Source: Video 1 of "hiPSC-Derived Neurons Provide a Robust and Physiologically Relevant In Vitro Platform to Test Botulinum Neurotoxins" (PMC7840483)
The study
The authors compare four kinds of neurons derived from human induced pluripotent stem cells (hiPSC), including motor neurons, as culture models for testing botulinum neurotoxins, and they characterise the motor neurons' physiology, alone and with human myotubes.

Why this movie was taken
It is part of the functional characterisation of the motor neurons grown alone. Commercial hiPSC-derived motor neurons (iCell Motor Neurons) at day 28 of culture were loaded with the calcium dye Cal520-AM (greyscale, brighter when calcium rises) and filmed live on a spinning disk microscope at 20X, 37°C. The methods give one image every 500 ms and 3 min films; whether this file keeps that timing is not stated. Single panel, no clock or scale bar visible in the frames seen. A yellow printed label, "TTX addition", marks the part with tetrodotoxin (1 µM in the methods), a sodium channel blocker. The methods also describe a 0.1% DMSO vehicle; whether it appears in this file is unsure.

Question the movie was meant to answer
What does the calcium signal in these cells do over time without drug, and does it differ with TTX?

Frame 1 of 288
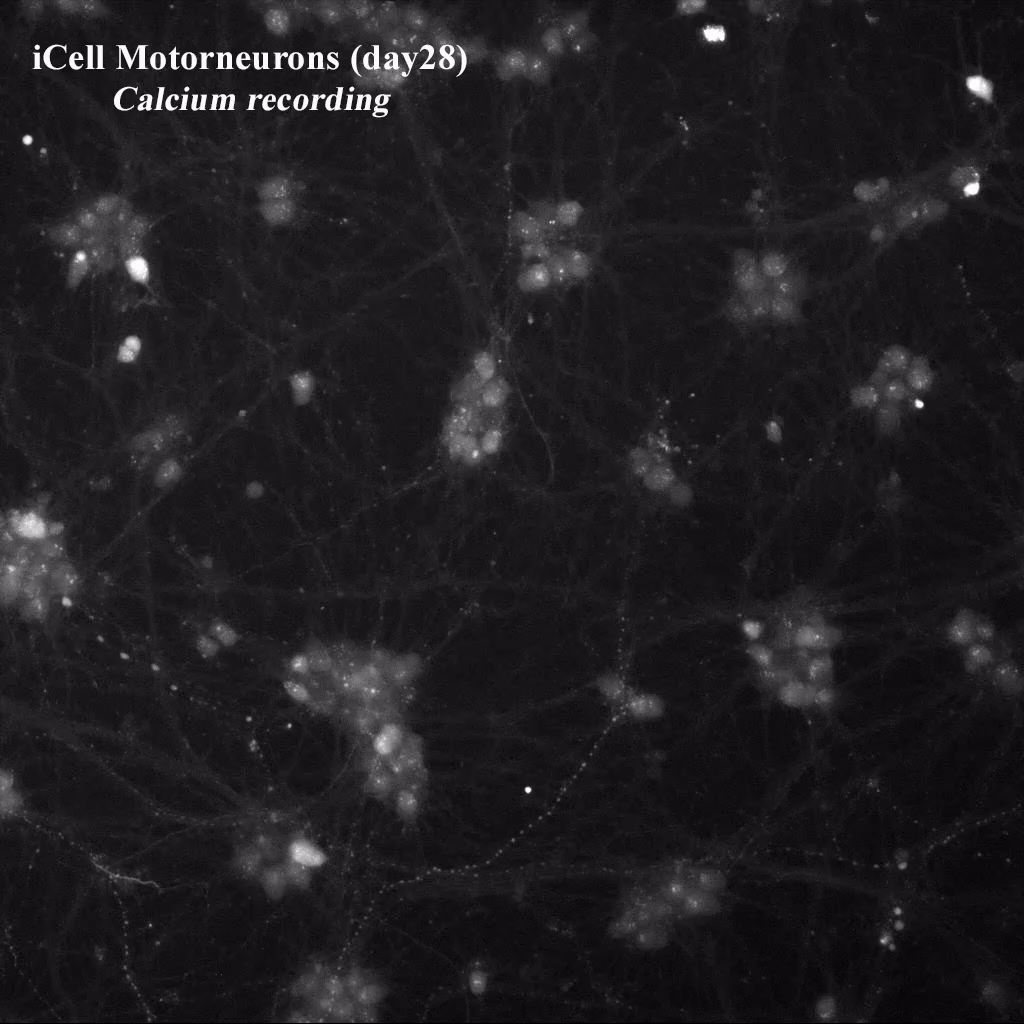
These human iPSC-derived motor neurons have, by day 28, gathered their cell bodies into clusters of a few to some dozens, joined by bundled axons and finer neurites that span the open ground between them. Clumping like this is common in long-term motor neuron cultures, where somata adhere to one another and neurites under tension draw them together. In such neurons, sodium channels drive action potentials; the depolarisation opens voltage-gated calcium channels, and calcium enters the soma and terminals, where it triggers transmitter release. Pumps and exchangers then clear it over hundreds of milliseconds to seconds, so Cal520 reports firing as a fast rise and slower decay. Tetrodotoxin will test whether any such signals need sodium spikes.

Most somata now look dim and fairly even, consistent with low resting calcium, though one frame cannot separate silence from a pause between events. A few isolated or cluster-edge cells are far brighter; their compact, rounded shape suggests calcium-overloaded or dying cells, or heavy dye uptake, rather than firing. Bright puncta in somata are probably dye trapped in organelles. Some thin neurites are beaded, which could mark varicosities or early axonal degeneration. Because brightness also depends on dye loading and focus, change within each cell over time will be the useful evidence.

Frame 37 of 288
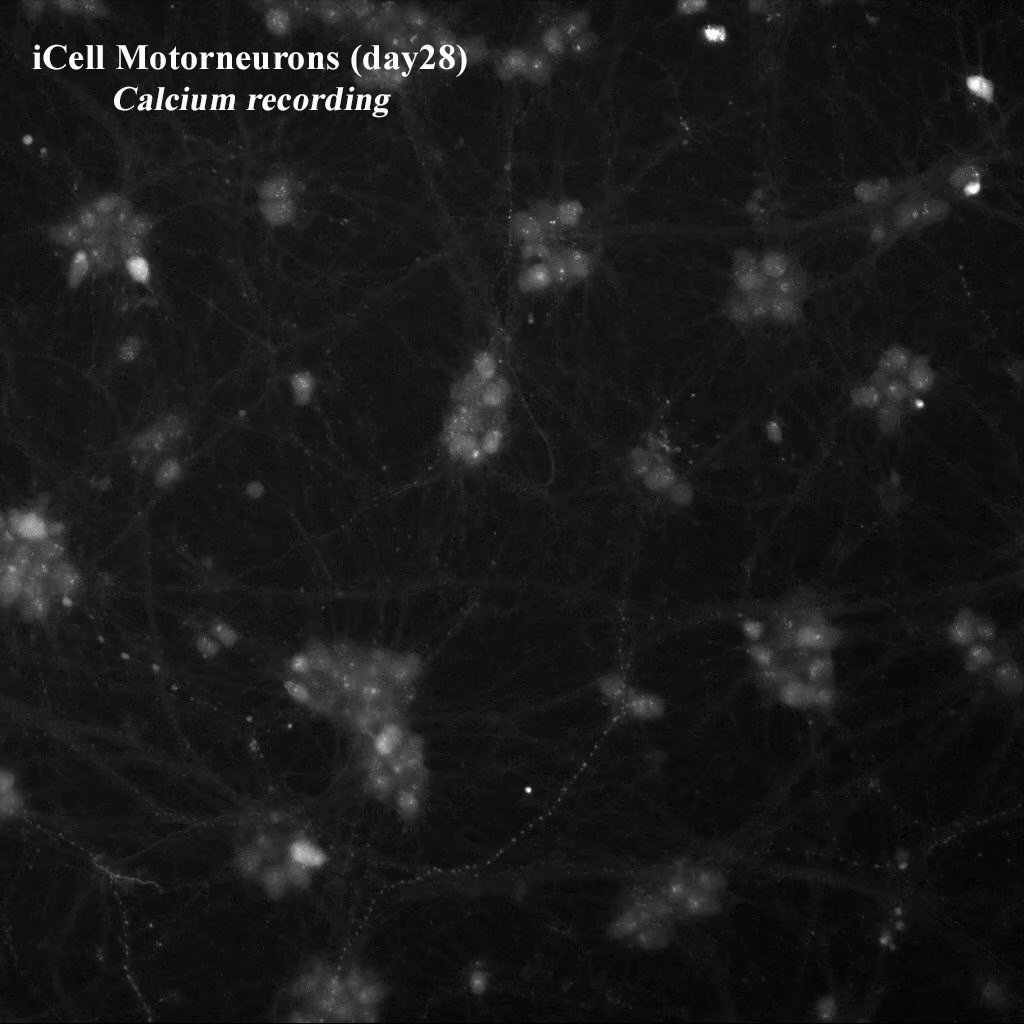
One small pair of touching cells, lying apart from the clusters, is producing repeated calcium transients, while most other somata stay near their resting level. The pair starts bright, falls to a dim baseline within about six frames, more than doubles its signal at frames 17 to 19 and is dim again by frame 24. That corrects my first note: these cells were caught mid-event, not calcium-overloaded or dying, since they clear the calcium and can fire again.

The likely source is a short burst of action potentials opening voltage-gated calcium channels, with pumps and exchangers then restoring the baseline, although release from internal stores could look similar. Both lobes change together, so they may be coupled, share an input or be one cell.

Other single cells are active too. A compact cell between the upper clusters gives brief blips, most of each lasting one frame, at frames 7, 10 and 35. At frame 35 at least five small somata scattered across the field brighten in the same frame as this cell, so part of the network is already linked, although the large clusters do not follow. A steady fade of about a sixth over the interval is probably bleaching.

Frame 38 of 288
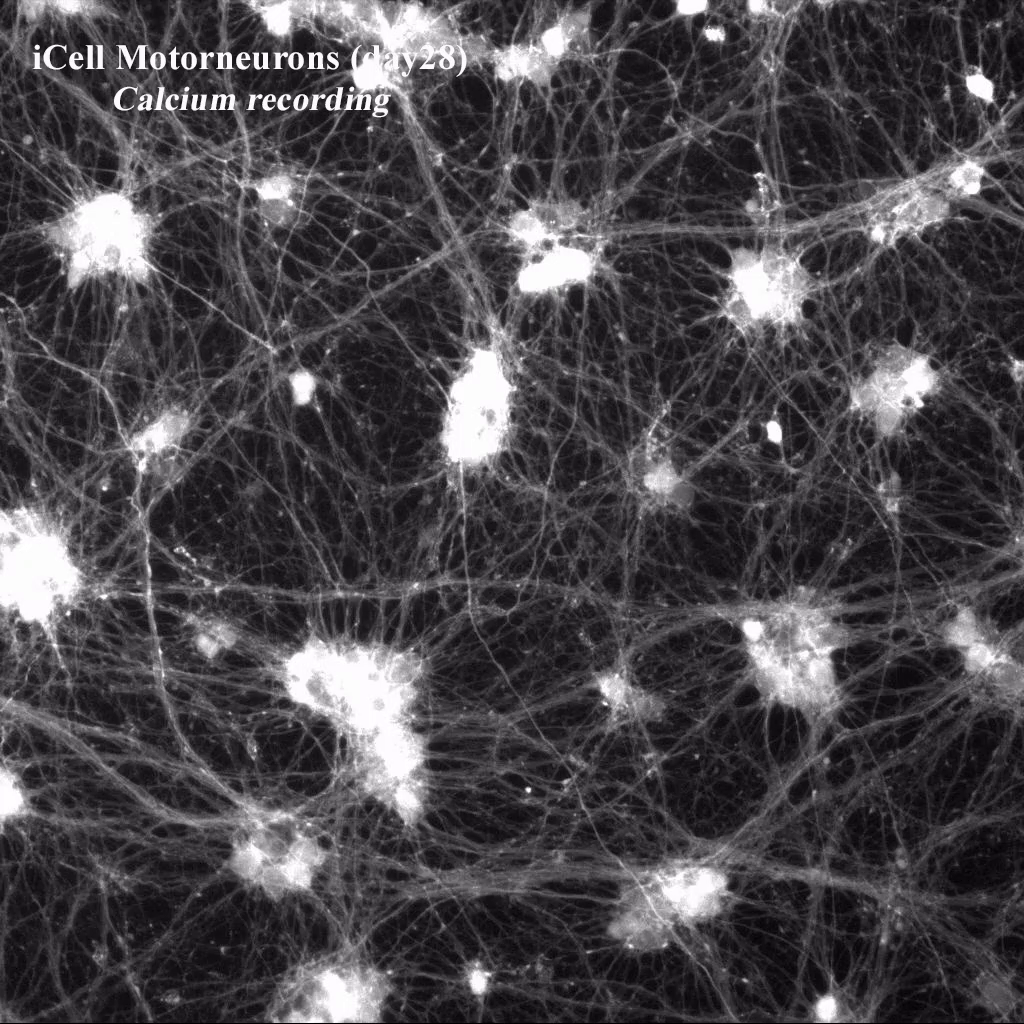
The network is now firing together: within a single frame, calcium rises in nearly every cluster and in the neurites linking them, whereas one frame earlier most somata were at rest. My last note's evidence against a network-wide burst therefore applied only to the frames before this one. The likely cause is recurrent excitatory transmission, probably glutamatergic as in similar cultures: once enough cells fire, sodium spikes travel along the axons and recruit the other clusters, and voltage-gated calcium channels open in somata and neurites.

A change in exposure would not explain this, because several bright specks and compact cells gain no signal, and one cell of a small pair stays dim while its partner brightens. That split suggests some cells are weakly connected or not excitable. Onset is too fast to show where the burst began, and saturation hides individual somata. If sodium spikes carry it, tetrodotoxin should abolish such events.

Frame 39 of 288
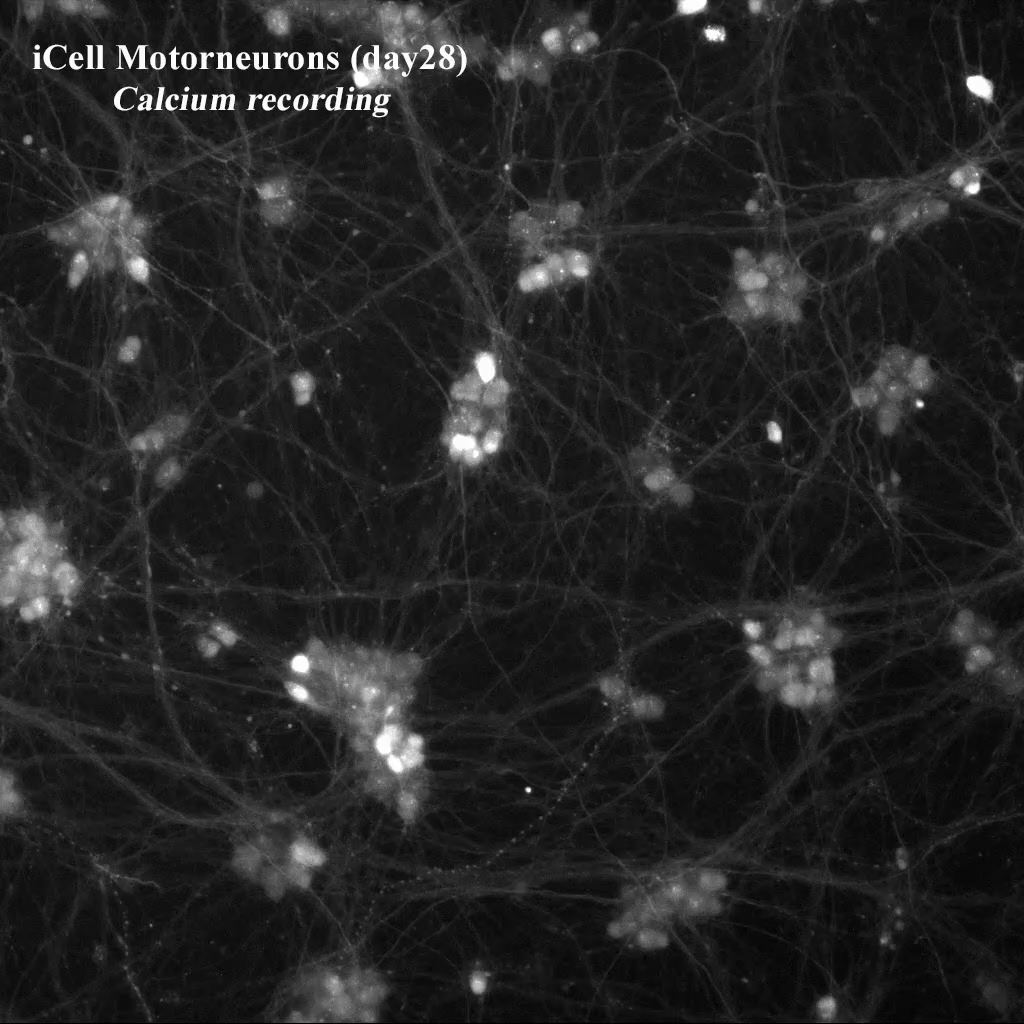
The burst is already ending: calcium falls across the clusters and their connecting neurites within one frame of the peak, by roughly four fifths of the rise over the field as a whole. Firing has probably stopped almost together everywhere, perhaps through synaptic depression and spike after-hyperpolarisation, letting pumps, exchangers and buffers clear calcium. Thin neurites empty fastest, while somata that had saturated can be resolved again and are only partway down. Several cells and specks outside the burst keep their signal throughout, so a simple loss of illumination does not fit.

The two somata at the edge of the large cluster and the tip of the central cluster remain very bright. They had been at less than half this level one frame before the burst, so most of their present signal is burst calcium still to be cleared, not fixed dye.

The isolated pair of touching cells behaves differently: it gained little at the peak but now doubles its resting signal, so it is firing just after the shared burst rather than with it. The long beaded neurite looks clearer only because the surrounding glow has gone, since its own signal is back near its pre-burst level.

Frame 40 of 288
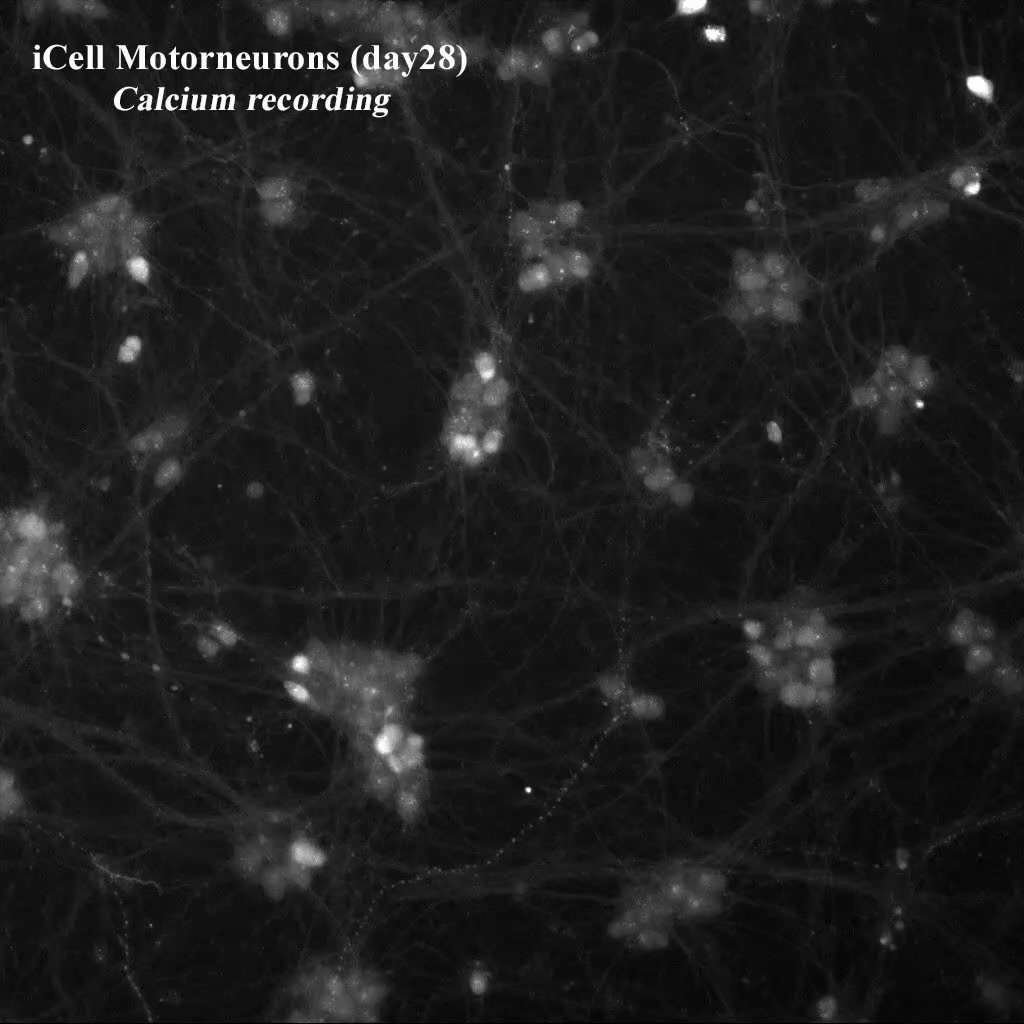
Calcium is still being cleared after the network burst. Most somata and the axon bundles between clusters dim further, the thin bundles being nearest to rest. The very bright somata also lose signal, including the two at the edge of the large cluster and the one at the tip of the central cluster, where about half of what was gained is already gone. Pumps and exchangers working against a larger load would produce this slower, stepwise return.

One element goes the other way. The isolated pair of touching cells reaches its own peak now, two frames after the network peak and at about two and a half times its resting level, while the clusters fade around it. Its spikes may be driven late by synaptic input from the burst, or may follow release from inhibition, although local calcium entry or store release without spikes remains possible. No other cell body clearly gains signal in this step. The long beaded neurite only stays visible as the surrounding glow fades, which gives no sign of firing of its own.

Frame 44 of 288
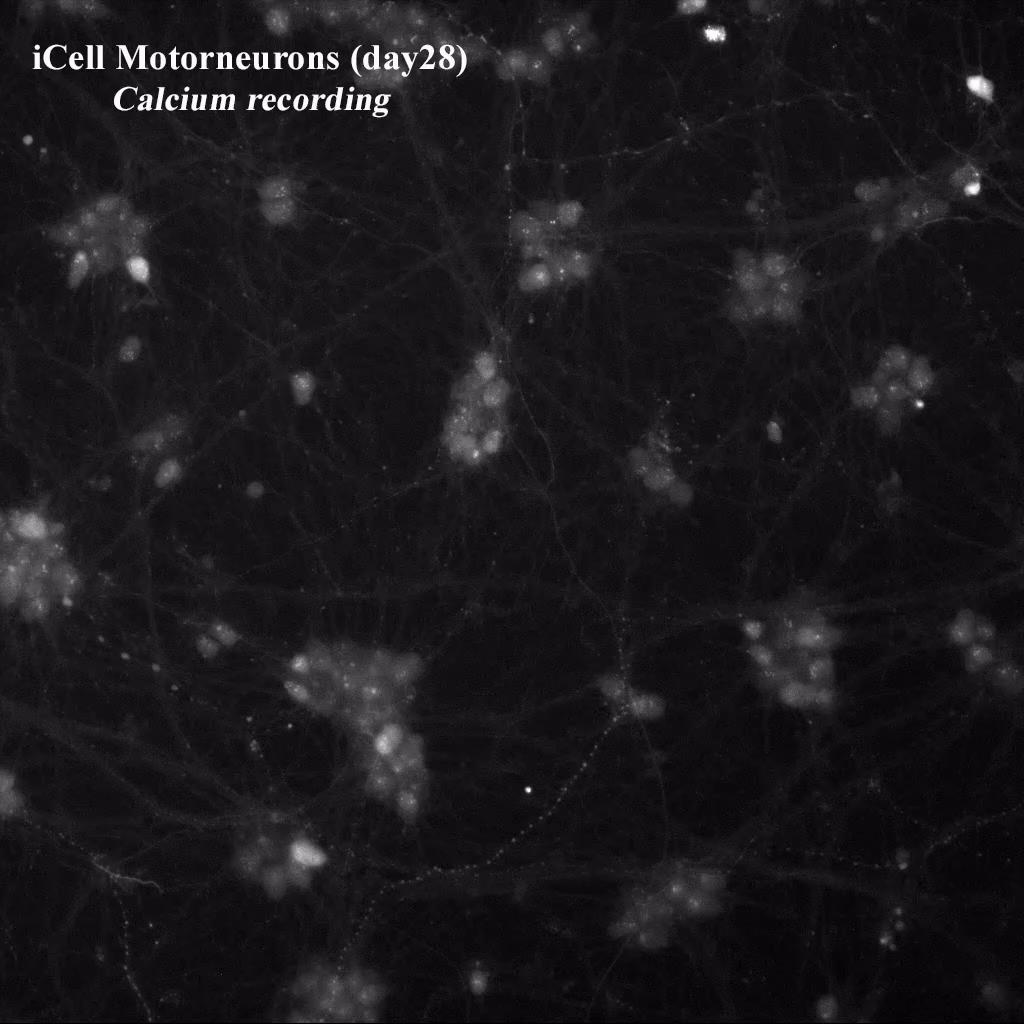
The motor neurons are finishing recovery from the network burst, and somata differ in how fast they clear calcium. Most cluster cells are already near baseline, while the brightest somata in the central and large clusters, including the two at the large cluster's edge, fade stepwise over four frames. Slow clearance probably reflects a larger calcium load, or fewer pumps and exchangers relative to cell volume. A few isolated, very bright cells barely change and remain candidates for calcium overload or heavy dye loading.

The isolated pair stays bright for about two frames, then falls, completing a transient that outlasted the burst.

Smaller parts of the network fire again while the clusters rest. At frame 42 the same scattered small somata that lit together at frame 35 brighten together once more, so they probably share a stable input. At frames 41 to 43 fine beaded axons near the upper clusters, and by 44 one leaving the central cluster, gain signal along most of their length within about two frames. Trains of spikes in single neurons would do this, raising calcium at varicosities without recruiting the clusters.

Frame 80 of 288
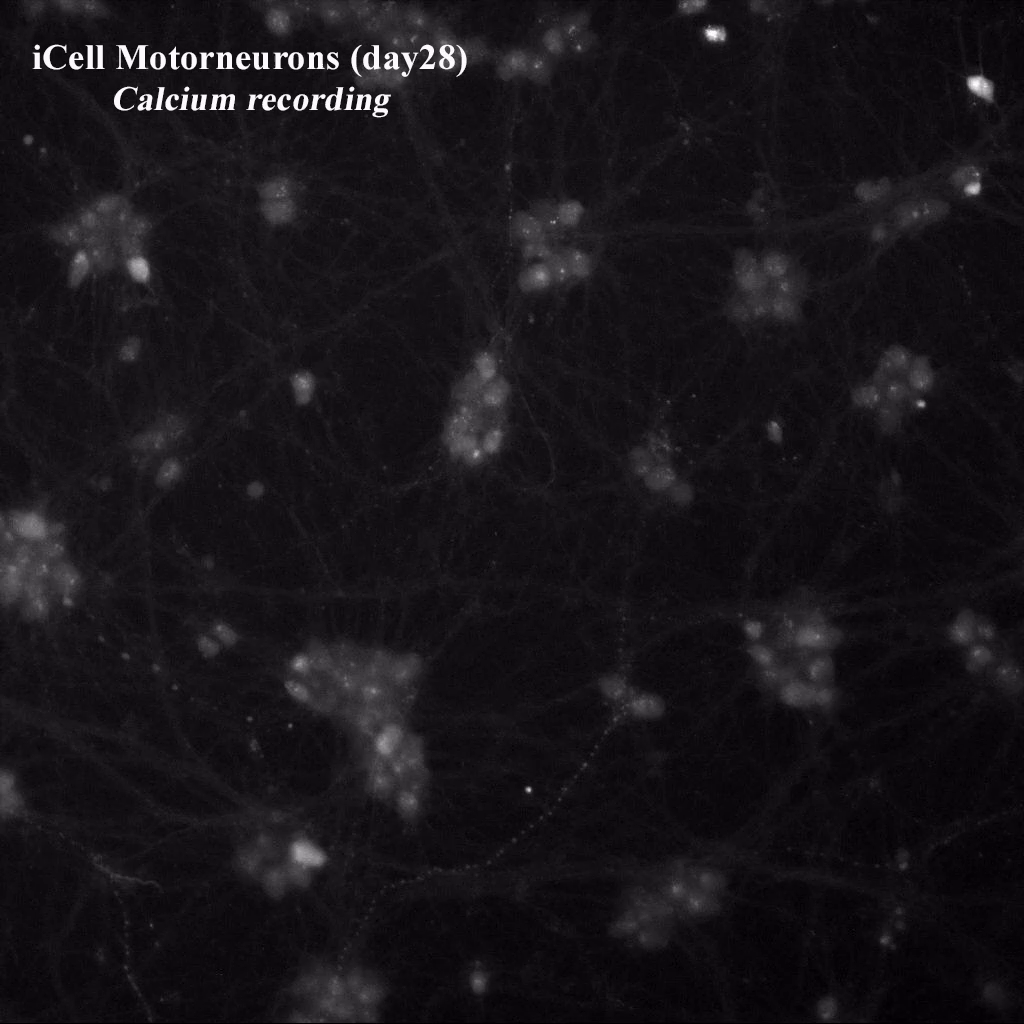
The motor neurons are now in a quiet phase between bursts, with the clusters holding near-resting calcium over 36 frames. Because no tetrodotoxin label has appeared, this silence seems to be part of the culture's own rhythm. It probably reflects synaptic depression and slow after-hyperpolarisation, followed by a wait until enough spontaneous firing rebuilds to recruit the network. A similarly short pause in bursting under tetrodotoxin would therefore prove little.

The quiet is not complete. Single cells fire alone, most clearly a soma low in the field that doubles its signal at frame 61 and clears it within about two frames, and none of them recruits a cluster. Intrinsic spiking of this kind could be what eventually starts the next burst.

The late axonal signals were transient: the fine beaded axons near the upper clusters and the one leaving the central cluster fade within a few frames, so their firing has probably stopped and varicosity calcium been cleared. The long beaded axon dims slowly and steadily, as bleaching of resting dye would. The bright cluster-edge somata also fade only slowly now, so their remaining brightness is probably dye load or high resting calcium.

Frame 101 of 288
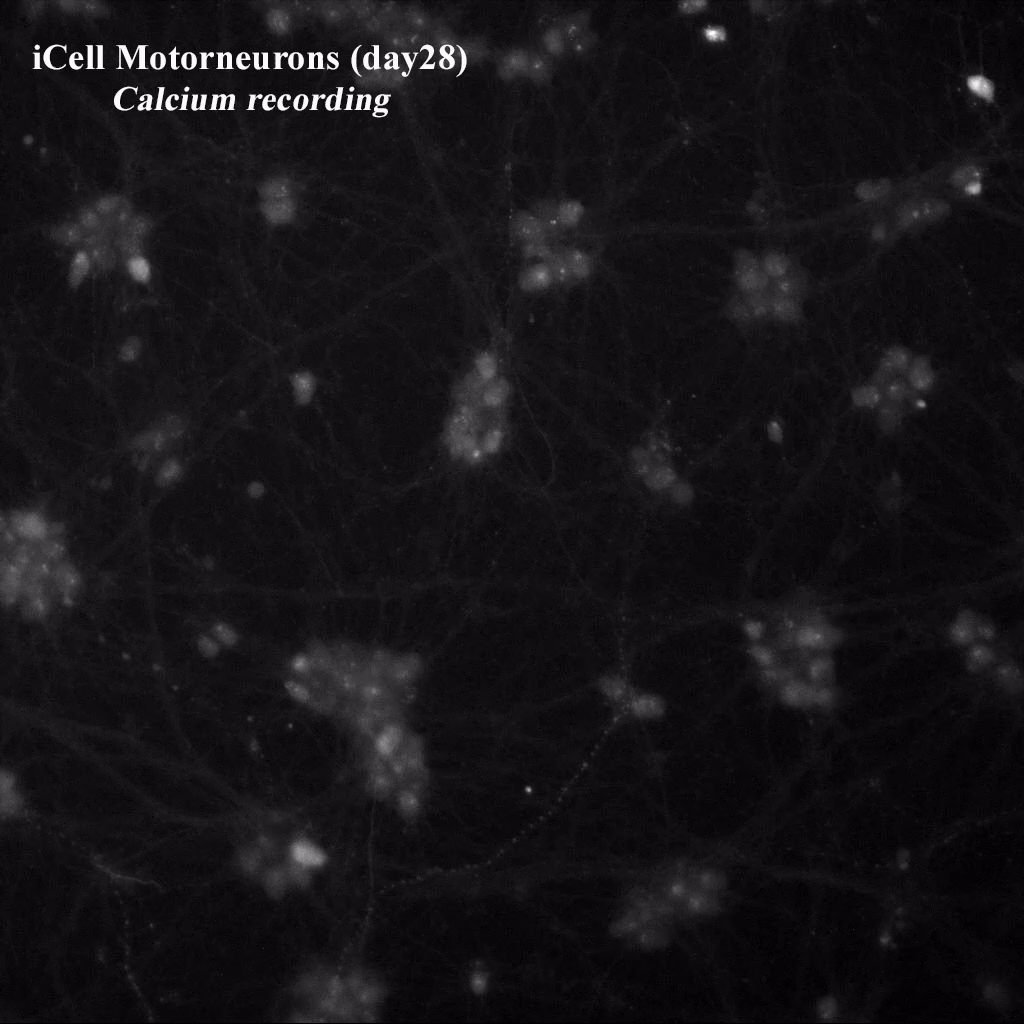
The network stays in its quiet phase, with somata in all clusters near resting calcium for another 21 frames, so the pause now spans nearly 60 frames without tetrodotoxin.

One process departs from this silence. Calcium advances along a smooth neurite that runs from the lower lobe of the large cluster toward the cluster below. It is raised near the large cluster by frame 81 and reaches about three soma diameters further along by frame 90, after which the whole stretch stays raised and slowly weakens. A front this slow, several seconds at the stated frame rate, cannot be an action potential, which would cross the distance within one frame. A calcium wave carried by release from the neurite's internal stores would fit, as would gradual filling from its parent cell; slow movement of dye-bearing material inside it is less likely, because the neurite stays lit behind the front. It does not recruit either cluster.

The compact cell between the upper clusters fires brief blips again at frames 84, 86 and 95, again alone. The long beaded axon fades steadily, consistent with bleaching.

